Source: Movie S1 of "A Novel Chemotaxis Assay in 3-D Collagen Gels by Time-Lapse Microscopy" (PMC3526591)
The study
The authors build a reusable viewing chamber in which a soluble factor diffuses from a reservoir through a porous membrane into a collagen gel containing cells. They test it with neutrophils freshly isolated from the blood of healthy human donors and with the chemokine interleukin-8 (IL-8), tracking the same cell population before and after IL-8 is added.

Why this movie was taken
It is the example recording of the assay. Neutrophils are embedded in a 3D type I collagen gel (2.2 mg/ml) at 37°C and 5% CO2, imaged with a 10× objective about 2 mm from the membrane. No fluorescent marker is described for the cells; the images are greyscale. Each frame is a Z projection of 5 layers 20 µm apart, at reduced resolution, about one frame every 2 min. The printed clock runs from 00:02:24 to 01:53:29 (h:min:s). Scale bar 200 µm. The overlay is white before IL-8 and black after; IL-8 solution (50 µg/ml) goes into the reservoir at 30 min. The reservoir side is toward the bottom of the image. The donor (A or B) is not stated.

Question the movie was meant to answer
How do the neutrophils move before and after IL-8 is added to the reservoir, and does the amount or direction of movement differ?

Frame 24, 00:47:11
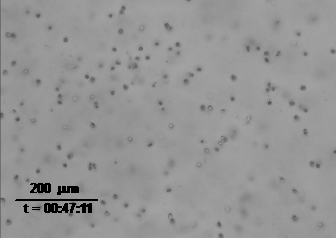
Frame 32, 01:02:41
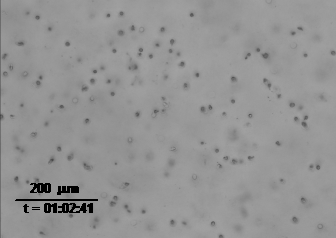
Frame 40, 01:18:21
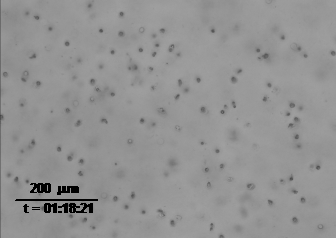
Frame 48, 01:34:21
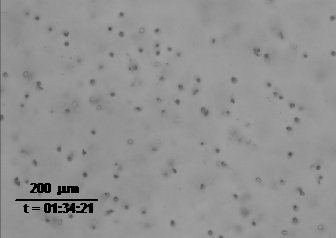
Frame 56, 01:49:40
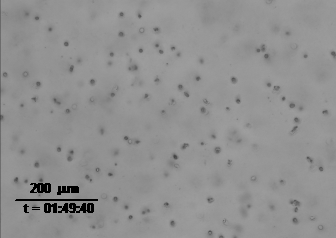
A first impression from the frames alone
Reservoirward steering appears and fades as if the IL-8 front carries a transient sensing window past the cells. Seen (notes): motility rises from about 00:43, about 80% of travelling cells end nearer the reservoir at 00:47-01:03, about two-thirds do at 01:18-01:34 and about half afterwards, while motility stays high. Established: the occupancy difference across a cell is best when concentration is near receptor affinity and falls at saturation. Inference: in one-dimensional diffusion from a constant source (about 6 µM from 50 µg/ml; assuming D near 100-150 µm²/s, nanomolar affinity, no membrane delay or binding), IL-8 2 mm away would be about sub-nanomolar when cells first wake and hundreds of nanomolar, strongly saturating, around 01:34. The front also has its steepest relative gradient when it first arrives. Simple saturation could therefore produce both the onset and the loss of steering while a spatial IL-8 gradient still exists. The agreement is not proof, because desensitisation and cell-made attractants fit too.

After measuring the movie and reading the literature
Neutrophil steering toward IL-8 rises, then fades
After IL-8 is added, most travelling human neutrophils in a collagen gel head for the source for about 35 minutes and then keep crawling with little or no preferred direction, a transient the authors already plotted and tentatively blamed on saturated receptors.

The neutrophils in this one movie steer toward the reservoir and then lose their direction. After removing movement shared by still cells, 95 of 123 travelling-cell counts between 43 and 78 min ended nearer the reservoir, against 57 of 105 afterwards (p=0.0004). One value per track gives the same result (80 against 56 tracks, p=0.0007; stricter linking p=0.014), and a tracking-free count has the same shape, though weaker at longer lags. Before IL-8 only 10 of 33 went that way, a slight opposite bias. Cells did not stop: mean speed stays near 2 µm/min, though persistence drops somewhat. The fade is earlier than the first reader wrote, with 22 of 41 at 78-92 min, and a small residual bias is not excluded.

The paper already shows this. Fig 6A plots velocity toward the source peaking and returning almost to zero by 95-100 min while speed stays raised; the text calls it transient, and the Discussion proposes receptor saturation. The cumulative index in Fig 8A hides the loss. Fig 5A reports a larger fall in the motile fraction than I measure.

The cause is untested. No IL-8 was measured, and there is one dose and one position. The authors' diffusion model does put IL-8 near 0.3-1 nM at 43 min and 235-313 nM at 94 min, so saturation is plausible. Three results speak against a simple version: steering outlasts the window calculated for Kd 1-4 nM; donor B steers by 35 min, before the model delivers IL-8; and the fade shows no significant near-to-far sweep. Far cells seemed to wake later (10/49 against 33/73 tracks), but they are less motile throughout and the extra lag is not significant. Receptor internalisation is a close rival: in zebrafish, Cxcr1 is internalised while retained Cxcr2 supports random motion. I put saturation at about 40% and desensitisation at about 35%.

One by-product is not in the paper. Between 39 and 65 min, 44 still cells throughout the field shift 6.6 µm toward the reservoir, as does the out-of-focus background (6.1 µm). Uncorrected, this more than triples reservoirward velocity at 41-46 min (0.94 against 0.27 µm/min). If the published tracks were not corrected, and the text mentions no correction, the early Vy rise and the 45 min peak in Fig S1A are inflated; that is inference. It does not explain steering at 65-78 min.

Steering only near receptor affinity is established. The finding is real, ordinary and in print.

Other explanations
1. Receptor desensitisation/internalisation with exposure (about 35%; can combine with saturation). For: in zebrafish, Cxcr1 is internalised while Cxcr2 stays and supports random motility, which would give lost direction with kept motility; it also tolerates donor differences. Against, weakly: cells that first move after 80 min go down in 4/5, but they had been exposed as long as the others, so this does not discriminate. No receptor data here.
2. Turnover: steered cells leave the field or focus (about 10%). For: detections fall from about 126 to 105. Against, not significant: cosine falls within the same 16 tracks, p=0.10.
3. Cell-made attractants (about 10%). Not measured; no cluster test was done.
4. Flattening gradient without saturation (about 5%): relative gradient falls roughly fourfold by calculation.
5. Drift: real, but rejected as the main cause. 31/38 still go down at 65-78 min after correction, and still cells move only 0.6 µm at 67-92 min.

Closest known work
Nearest: PMC3526591 (opened, the source): same recording type, same transient, saturation proposed. What is left as new is only the measured 6.6 µm whole-field drift during onset and an inconclusive near-far comparison.
PMC7066204 (opened passages): simulations in which imposed gradients steer only near Kd and fail by saturation (0-3 µM few, 0-30 µM almost none). Same principle; differs as modelling/Dictyostelium.
PMC4794234 (opened passages): Dictyostelium under agarose, saturation abolishes steering at very high attractant; differs in cell and attractant breakdown.
PMC6856356 (opened passages): zebrafish Cxcr1 internalised, Cxcr2 sustained with random motion; same behavioural pattern, differs in wound setting and species.
PMC5507070 (opened passages): human neutrophils limited by weakening spatial and slower temporal gradients; differs in depleting sources.
PMC5789854 (opened passages): human neutrophils disperse in IL-8 mazes with low directionality; no passing front.
PMC3897492 (opened passages): 0-25 nM IL-8 gradients and a cited desensitisation model; differs in combined/opposing gradients.

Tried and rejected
- Near-far wake-up lag: significant at 44-56 min alone but not after allowing for lower top-third motility throughout; claim withdrawn to suggestive.
- Fade sweep: not significant, inconsistent sign.
- Same-track loss: 16 tracks, p=0.10.
- Late starters: 4/5 down, uninformative.
- Drift as the whole cause: rejected.
- First image-correlation drift estimate missed the slow drift; still-cell estimate used, confirmed on out-of-focus background.
- Tests that cannot be run: lower doses, other distances, labelled IL-8, receptor staining, a no-gradient movie.
- Frames 14-16 have an exposure jump and shift; the fade does not depend on them.

